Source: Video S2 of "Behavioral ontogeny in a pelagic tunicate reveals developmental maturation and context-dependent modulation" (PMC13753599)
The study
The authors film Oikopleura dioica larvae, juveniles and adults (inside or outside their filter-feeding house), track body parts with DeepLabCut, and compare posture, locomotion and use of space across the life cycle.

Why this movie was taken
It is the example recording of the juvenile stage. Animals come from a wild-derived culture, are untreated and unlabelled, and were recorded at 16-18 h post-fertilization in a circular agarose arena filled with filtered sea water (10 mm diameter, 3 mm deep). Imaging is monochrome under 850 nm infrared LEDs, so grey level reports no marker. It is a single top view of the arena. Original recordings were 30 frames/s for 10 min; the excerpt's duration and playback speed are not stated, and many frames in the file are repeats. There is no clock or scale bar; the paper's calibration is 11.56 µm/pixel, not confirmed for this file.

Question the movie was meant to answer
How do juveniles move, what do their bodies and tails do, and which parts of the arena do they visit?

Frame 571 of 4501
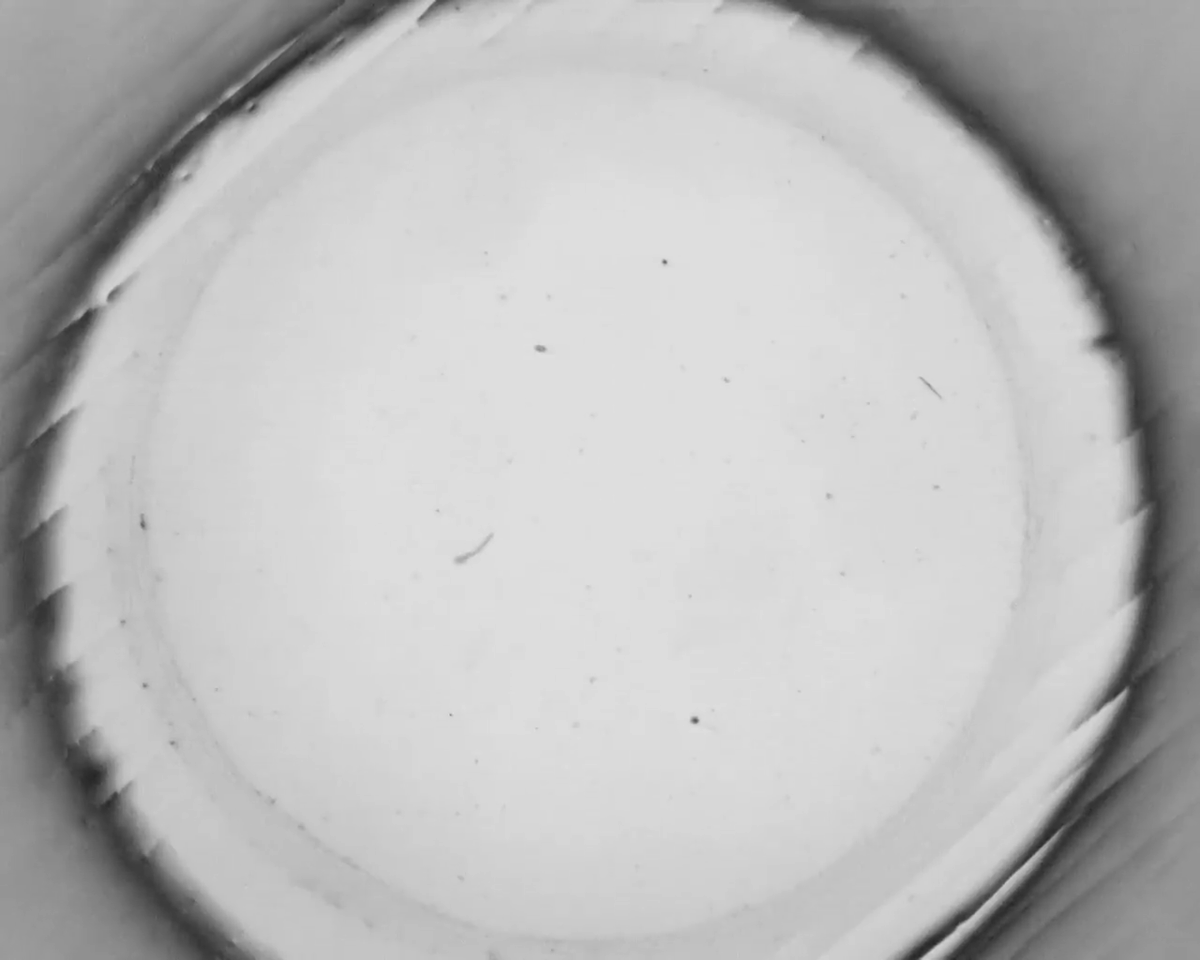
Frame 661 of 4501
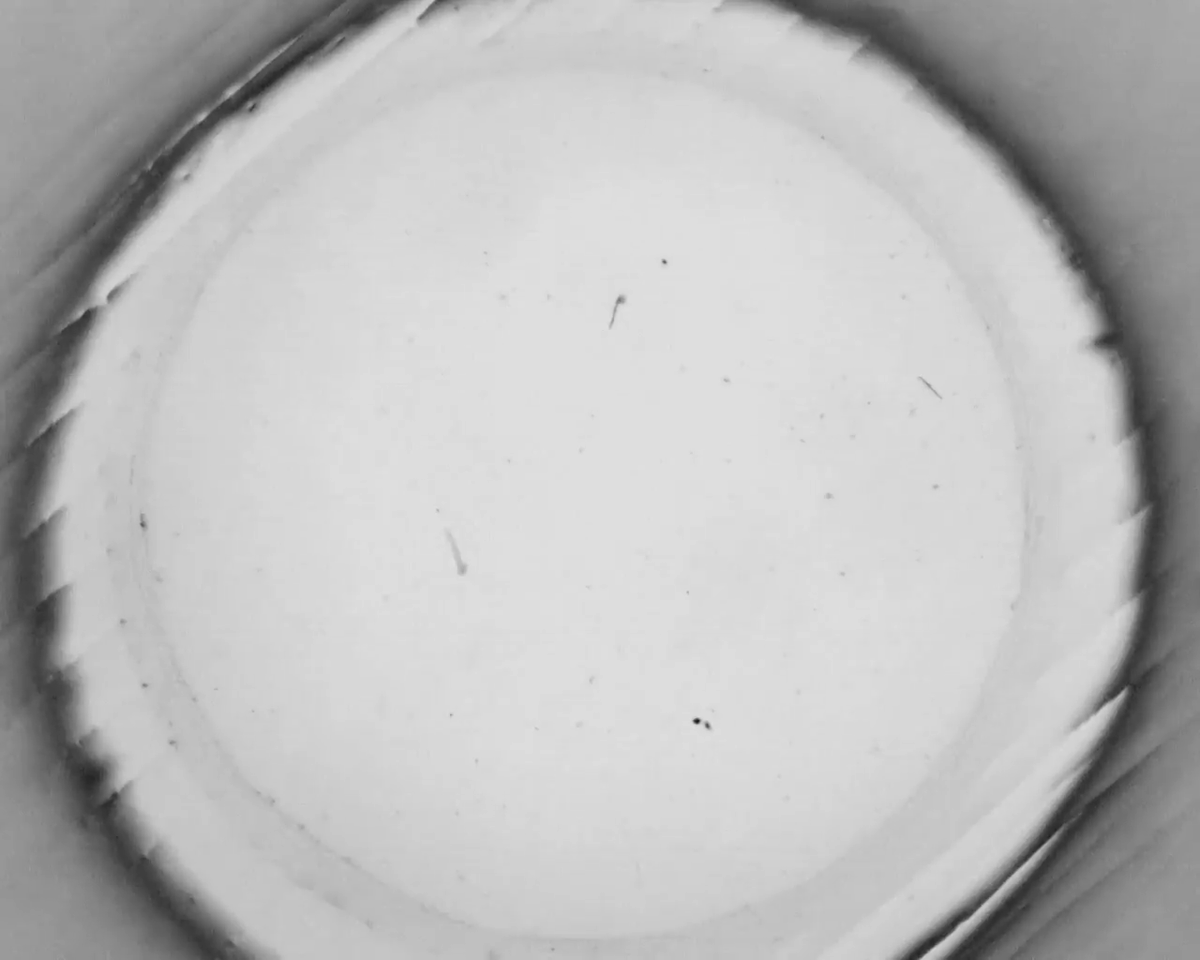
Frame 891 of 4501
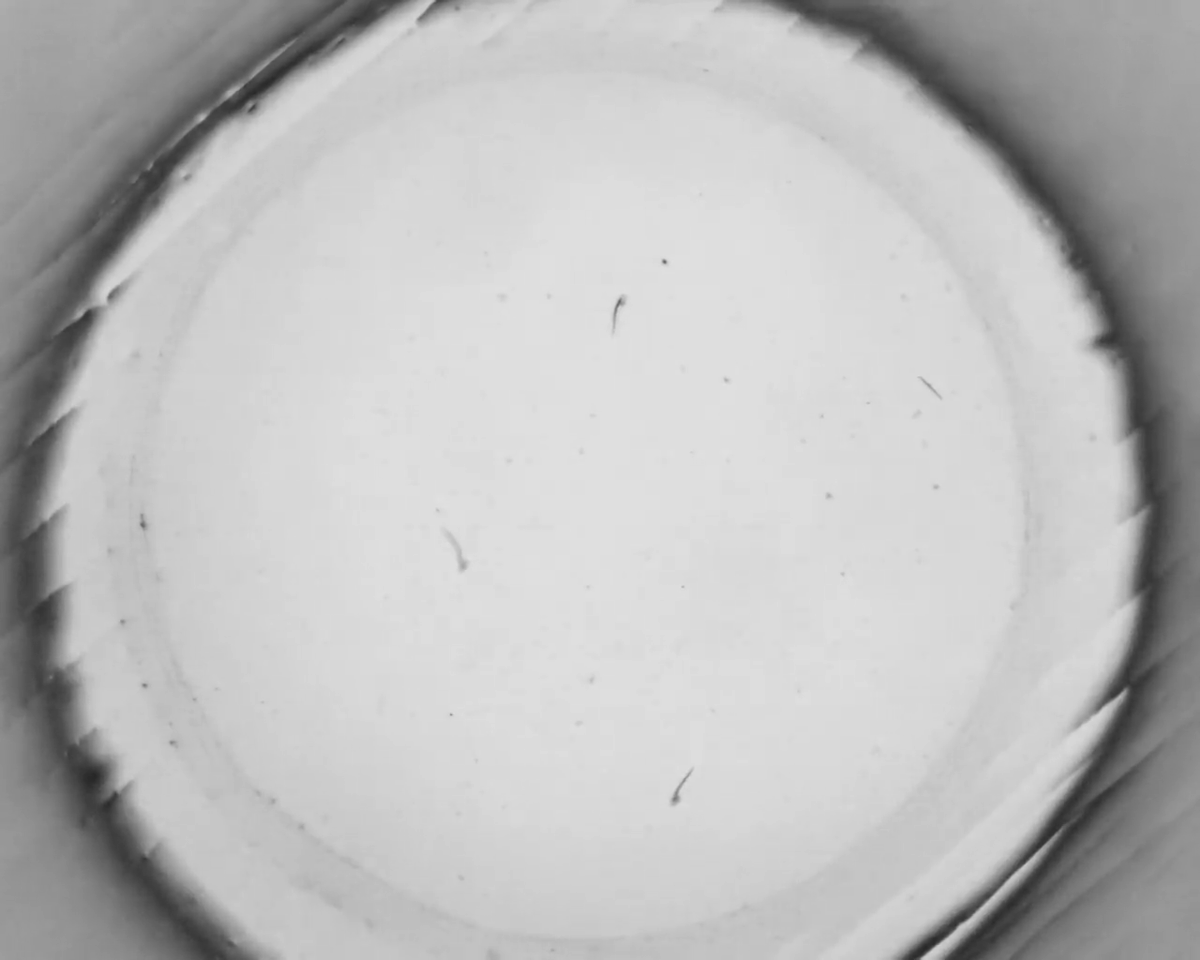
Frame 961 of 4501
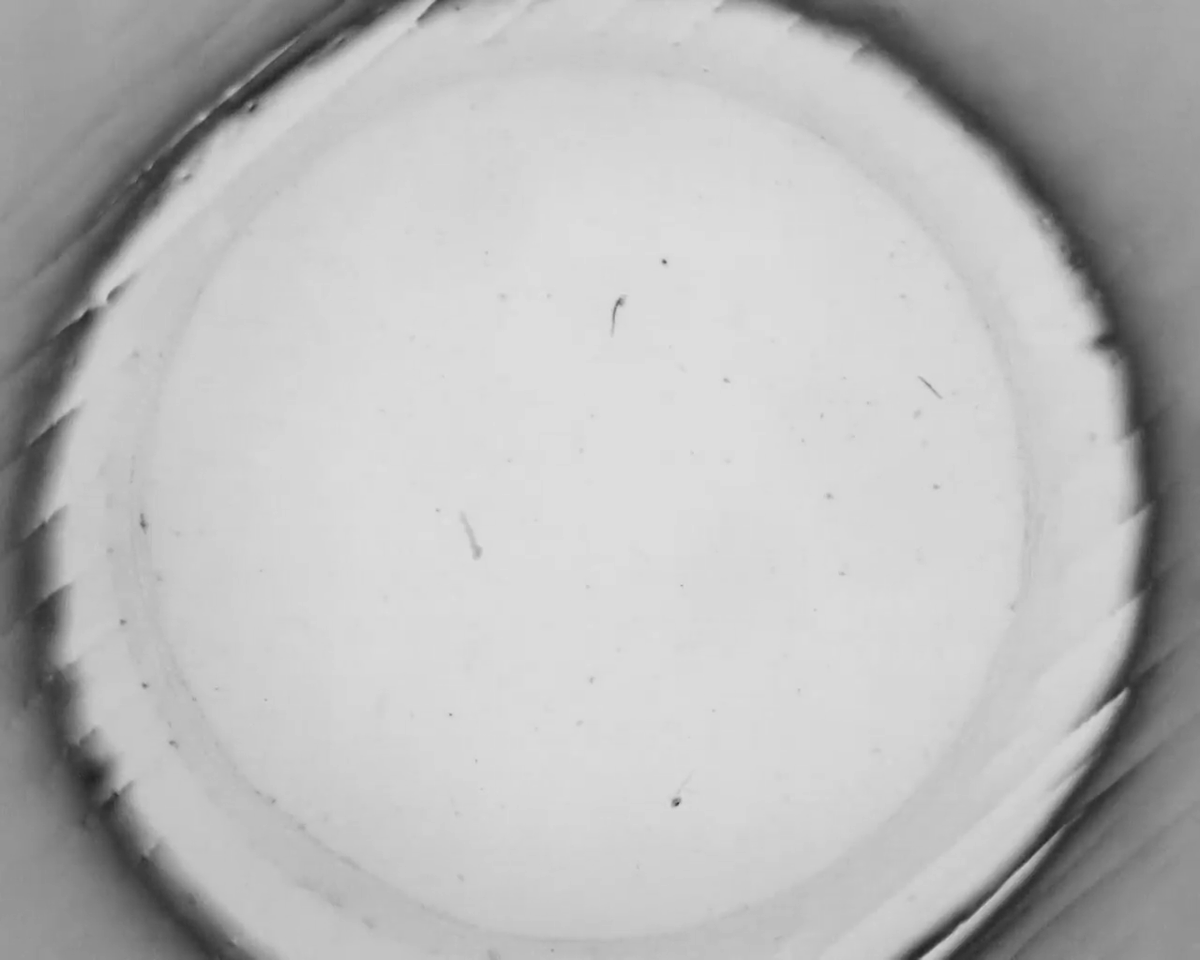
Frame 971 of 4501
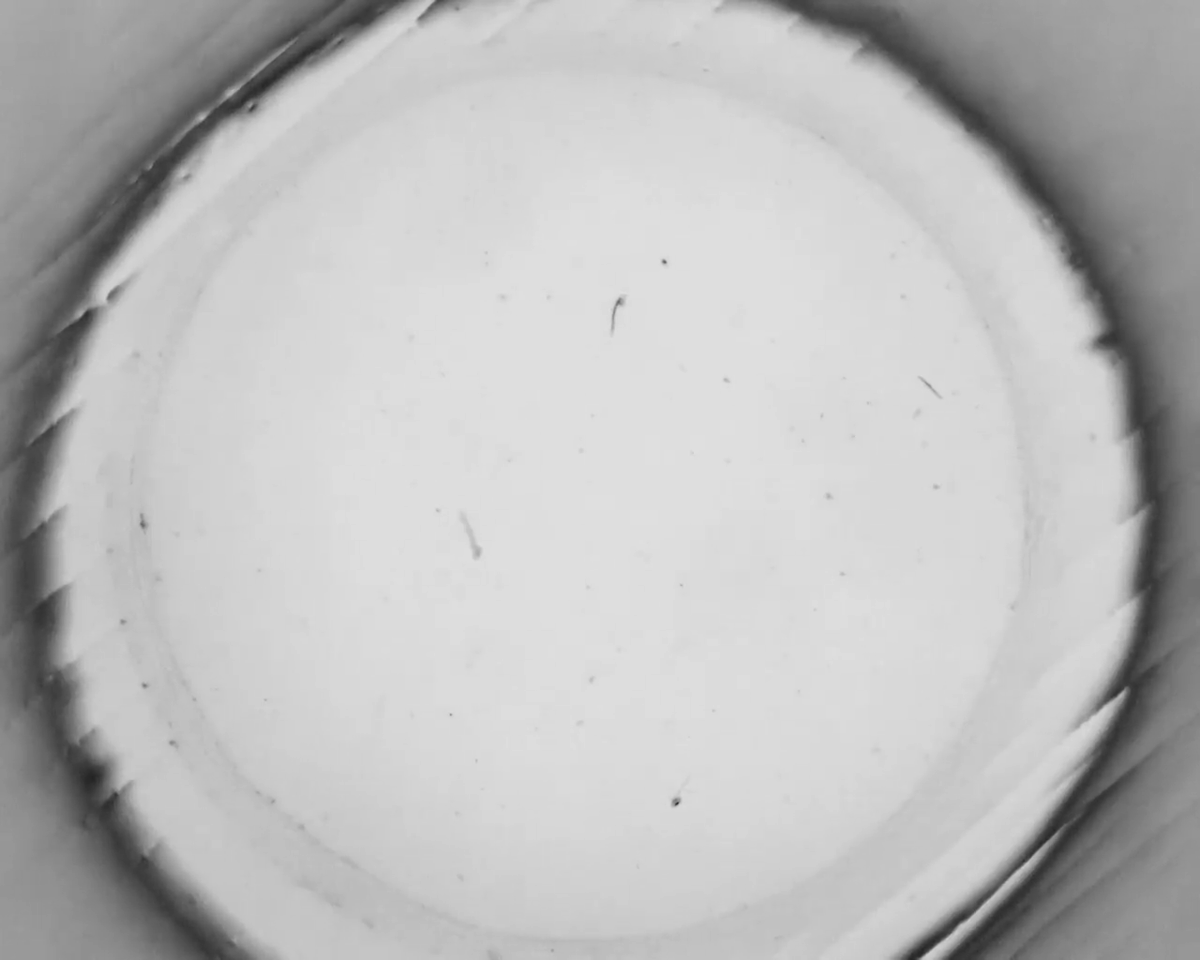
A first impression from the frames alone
The resting tail curves slowly, then the next bout resets it to nearly straight. Frames: the tail leaves most bouts nearly straight and bends gradually while the trunk stays parked. The notes measured a rise in all 16 rests without loss of visible length, and the clearest case is the long rest at about 3215-3601. Established: an elastic notochord alone should straighten a relaxed tail. Inference: slowly rising one-sided muscle tone is plausible. If curvature reports a building motor drive, it could predict the next bout. Slow viscoelastic creep back to a curved rest shape is a serious passive alternative.

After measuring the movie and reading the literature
Resting juvenile's tail slowly curls, always one way
In one young sea-tadpole, after each of 17 swimming bouts the tail started almost straight and slowly curled to the same side by about 15 to 27 degrees, and in 16 complete rests I found no sign that the amount of curl sets off the next bout.

Cause is untested here: no paralysed animal, muscle recording or side view exists, and no second juvenile recording could be measured. What follows is mainly one animal.

Juvenile Oikopleura in this movie swim in short bouts and then park. I tracked the midline of the long-bodied juvenile in every decoded frame (every eighth) and found 18 rests, 17 of which follow a bout. The reader's observation holds. The tail leaves a bout almost straight (-1.5 +/- 3.5 degrees) and bends while the body stays parked, to about -22 degrees after 192 frames. Bend rises in 17 of 17 post-bout rests, against 1.4 degrees of frame noise, and is plain by eye. The next bout throws the tail through large bends and the cycle restarts.

The reader did not note that the bend is to the same side in 18 of 18 rests, at headings all round the circle. That speaks against flow or an image-axis artefact and for a shape fixed to the body. The other two animals bend more late than early in 21 of 22 parked segments, to either side, but 13 of the 22 change apparent length, so tilt contributes; in the 9 stable ones bend grows in 9. A dorsal or ventral curl seen from whichever flank is up would fit (tail beat is dorsoventral); that is inference.

Is it true bending? A pure roll should keep end-to-end distance and lengthen the projected arc. On average chord fell 1.8% (p = 0.017) and arc did not rise, but chord rose in 5 of 17 rests, arc rose in 8, and tail width rose 2.3%. True bending is favoured, not proven.

Does it report a building motor drive? At equal elapsed time, rests about to end are no more bent in two of four time bins and 0.7 to 1.3 degrees more bent in the other two. Longer rests end more bent, so a strict threshold fails. With 16 complete rests a weak link could be missed, and end bend does vary less than duration. Return to a curved rest shape is likelier, but only one of the two longest rests clearly levels off and 6 of 17 look almost linear. Passive recoil and steady muscle tone cannot be separated.

The larval movie shows no such trend (61 of 152 segments), but larvae are small. Four juvenile clips were uninformative.

The source paper calls juvenile midlines straight with small deflections and pools postures; its Figure 1J heatmap could not be viewed. The nearest result opened is one-sided resting posture in Ciona larvae. An older Oikopleura study that names 'bending' was not available. Playback speed is unknown.

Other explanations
1) Passive viscoelastic return to a curved rest shape. For: fixed side, average slowing, similar course each time. Against: 6/17 rests nearly linear; no mechanical test. Probability 0.42.
2) Slow one-sided muscle tone that holds a posture without triggering bouts. For: one-sided, slow, reset by each bout. Against: nothing decisive; no muscle or nerve readout. Probability 0.33.
3) Building motor drive that predicts or triggers the next bout. For: monotonic rise; end-bend CV 16% against duration CV 36%; slightly more bend before onset in 2 of 4 time bins. Against: no excess in the other 2 bins; longer rests end more bent; the longest rest stayed bent without firing. With 16 rests a weak effect could be missed. Probability 0.12.
4) Rolling or tilting of an already curved tail. For: width +2.3%; arc rises in 8/17 and chord rises in 5/17; 13 of 22 segments of the other animals change length. Against: a pure roll should keep the chord and lengthen the arc by about 1.6%; on average chord fell 1.8% and arc did not rise. No side view. Probability 0.11.
5) Tracking, compression or flow artefact. Against: visible by eye, noise 1.4 deg, same side at all headings. Probability 0.02.

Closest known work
NEAREST OPENED: PMC9352054 (keyword passages). Ciona larvae have low-activity states distinguished by resting posture, most with unilateral tail bending or flicking; it also says they mainly keep a straight posture. Same: one-sided resting tail posture in a tunicate. Left as new: slow growth of the bend within each rest, reset by each bout, constant side, in juvenile Oikopleura.
PMC13753599 (source, opened): pooled juvenile postures, not aligned to bouts.
PMC10688231 (opened, keyword search only): O. dioica tail kinematics when filtering and swimming; nothing on resting curvature in the passage returned.
PMC6382837, PMC9880257 (listed in a check, not opened): Ciona larval behaviour; motor neuron activity.
Kreneisz and Glover, ref 32 of the source, names 'bending' among O. dioica tail movements; it did not come up in the searches and was not read, so prior description there is possible.

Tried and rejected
Strict fixed-curvature trigger: not supported in 16 rests, though power is low. Pure roll: disfavoured on average, not rest by rest. Per-rest exponential fits: time constants of 42 to 1919 frames, several at the fit bound, so no time constant is claimed. Juvenile clips mmc15, mmc16, mmc17 gave 0, 2 and 1 parked segments; mmc19 looked nearly motionless and its measurement ran out of memory. A last kinetics script failed on a syntax error and was not rerun.

